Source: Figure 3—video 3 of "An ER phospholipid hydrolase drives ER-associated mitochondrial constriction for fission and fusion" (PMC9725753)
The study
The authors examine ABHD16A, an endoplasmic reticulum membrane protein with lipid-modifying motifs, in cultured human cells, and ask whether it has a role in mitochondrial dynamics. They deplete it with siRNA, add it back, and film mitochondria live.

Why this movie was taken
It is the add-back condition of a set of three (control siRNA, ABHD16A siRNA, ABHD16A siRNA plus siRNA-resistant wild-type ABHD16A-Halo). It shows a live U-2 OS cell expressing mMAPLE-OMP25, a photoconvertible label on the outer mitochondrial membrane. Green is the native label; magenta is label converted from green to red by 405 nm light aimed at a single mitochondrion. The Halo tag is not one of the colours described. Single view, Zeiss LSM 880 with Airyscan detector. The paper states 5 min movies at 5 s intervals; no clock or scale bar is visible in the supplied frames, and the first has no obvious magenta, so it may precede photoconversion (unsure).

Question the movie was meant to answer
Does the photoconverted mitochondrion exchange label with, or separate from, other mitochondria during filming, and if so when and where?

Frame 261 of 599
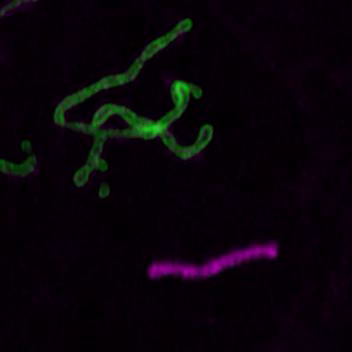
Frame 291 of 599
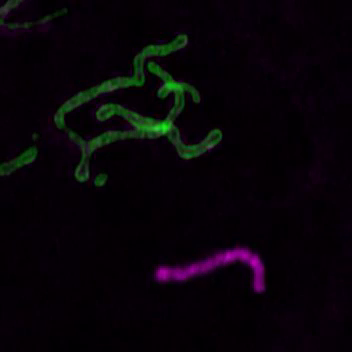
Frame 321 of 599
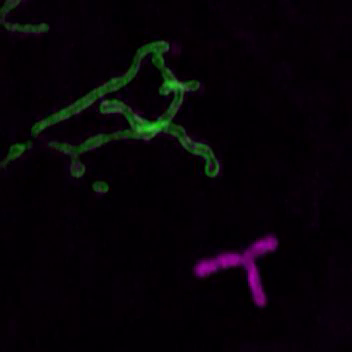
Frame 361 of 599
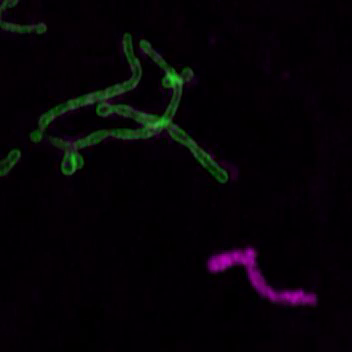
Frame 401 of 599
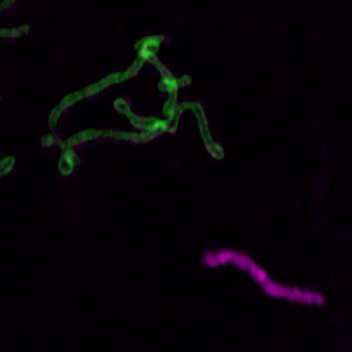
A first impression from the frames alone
A branch point travels through a continuous mitochondrion and is then absorbed. Seen: the hooked tubule becomes three-armed (321), the lower arm lengthens as both others shorten (338-361), and one smooth tubule remains (371). Inference: no pairing of arms keeps a fixed length, so two sliding fragments fit poorly. A membrane tubule drawn from the side of a continuous mitochondrion, with its junction sliding until one arm is used up, fits better. This would relocate a mitochondrion's end without fission or fusion.

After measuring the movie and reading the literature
Mitochondrial side branch appears, then is absorbed
In one filmed mitochondrion a third arm appeared at a bend for about 20 seconds and was absorbed while its outer-membrane label moved into another arm and total length stayed nearly constant, which looks like a version of the known pulling-out and retrieval of mitochondrial tubules.

What could not be tested comes first: there is no bleaching, matrix label, volume, microtubule label or faster sampling, so membrane continuity and the cause of movement are inferred. The case rests on one mitochondrion in one cell.

That mitochondrion, carrying photoconverted outer-membrane label, bends into a hook, shows three arms at four real time points (about 20 s), and becomes a plain tube. At onset the lower arm keeps its length and tip (48 to 47 px) while the left loses 33 px and a 33 px upper arm appears beyond the corner. So the first reader's claim that no pair of arms stays fixed is wrong for that step. From 345 to 375 it is right: left 51 to 39, upper 29 to nothing, lower 54 to 94. Between 335 and 345 the trend briefly reverses. The junction hardly moves in the image; tube passes through it.

Total length and total red stay nearly constant while the lower arm's share of label rises from 31% to about 68%. This favours one shared outer membrane during absorption. Against it, the left arm is about 1.3-1.4 times brighter per length at 335-345, as thickening or partial overlap would give; overlap should then have raised visible length by about 17 px, and it rose 2-4 px. A rapid fission and tip-to-side refusion at onset also fits and cannot be excluded at 5 s.

Relocation of an end is not supported here, since the same two tips are present before and after by the simplest tracking. One green event in the same movie (165-245) replaces a tip: the old one becomes a 21-24 px side branch that disappears while a new tip grows. But fusion came just before, and length was not conserved.

Of two other movies, none shows the full sequence. The control has a side branch that shortens unevenly and merges into a swelling; the knockdown has one ambiguous arm loss. No comparison between conditions is possible.

The source paper's Figure 3C shows this cell only at -15, 5, 265 and 280 s, and only fusion and fission are scored. The nearest paper I opened, PMC7478960, describes tubules extending and retracting from mitochondrial tips and sides; PMC10998583 describes retrieval of pulled tubules. The original tubulation paper was unavailable. In nine searches I found no arm-length account of a branch being absorbed. I regard this as a modest new case of known tubulation and retrieval.

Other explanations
1. Fission at the hook, the left piece slides forward, tip-to-side refusion, then absorption (about 0.25). For: onset lengths 87 and 48 kept; dim junction at 325; tip-to-middle fusion and fission are common in these cells. Against: both within one or two 5 s steps, no gap seen.
2. Two sealed, partly overlapping bodies throughout (about 0.08). For: brighter left arm at 335-345, an excess at 345 worth very roughly 17 px of tube. Against: uncovering it should raise visible length by about that much at 355; it rises 2-4 px, and left+upper falls 80 to 42, which fixed bodies would not do.
3. Hairpin or out-of-plane loop (about 0.05). Against: upper-arm signal per length is 1284 and 1451 at 345 and 355 against 1211 and 1346 in the lower arm. For: one short-segment value at 335 reads 2207, but that arm's whole signal over length is about 1460.
4. Lower arm is a new side tubule from 275-285 and the upper arm the old tip tucked at the corner (a variant within the main reading; about 0.1 of it). For: tip shifts about 33 px in one step; bright corner at 305. Against: length unchanged, 133-137 px.
5. Display or file artefact (under 0.02).

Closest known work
Nearest opened: PMC7478960 (keyword passages; Qin 2020). Same: thin tubules rapidly extended and retracted from the tip or side of mitochondria (dynamic tubulation, KIF5B). Left as new: only the arm-by-arm lengths and label share at a three-way junction, in one event; no new mechanism.
PMC10998583 (opened by keyword): pulled tubules can retract into the body instead of dividing; OMP25 label in COS-7, tail-autotomy fission counted in U2OS too. Differs: body-and-tail shape, focus on fission.
PMC3486901 (opened by keyword): three-way nodes made and lost by tip-to-side fusion and fission in its model; no absorption step in the rules read.
PMC4650629 (Wang 2015): tried, not available; it is the original tubulation paper and may show such branches.
PMC10052876 and PMC8355327: search openings only.

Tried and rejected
Two fixed-length bodies over the whole event: fits only the first step. Hidden overlap: weakened, not fully excluded, because the left arm is brighter at 335-345. Hairpin: unlikely on signal per length. The density script failed on a short arm and was rerun. Whole-network green skeleton was used only to pick endpoints by hand for a check. In a check, control row 345 is mistraced and left out, row 485 is unreliable; rows 295-315 are cut by the crop for the main tubule but not for the branch. Converted tubule in the control looked branched but green and red are displaced by motion between channels, so not counted. Frames 115-155 here show a Y becoming one tube, but straight after fusion.

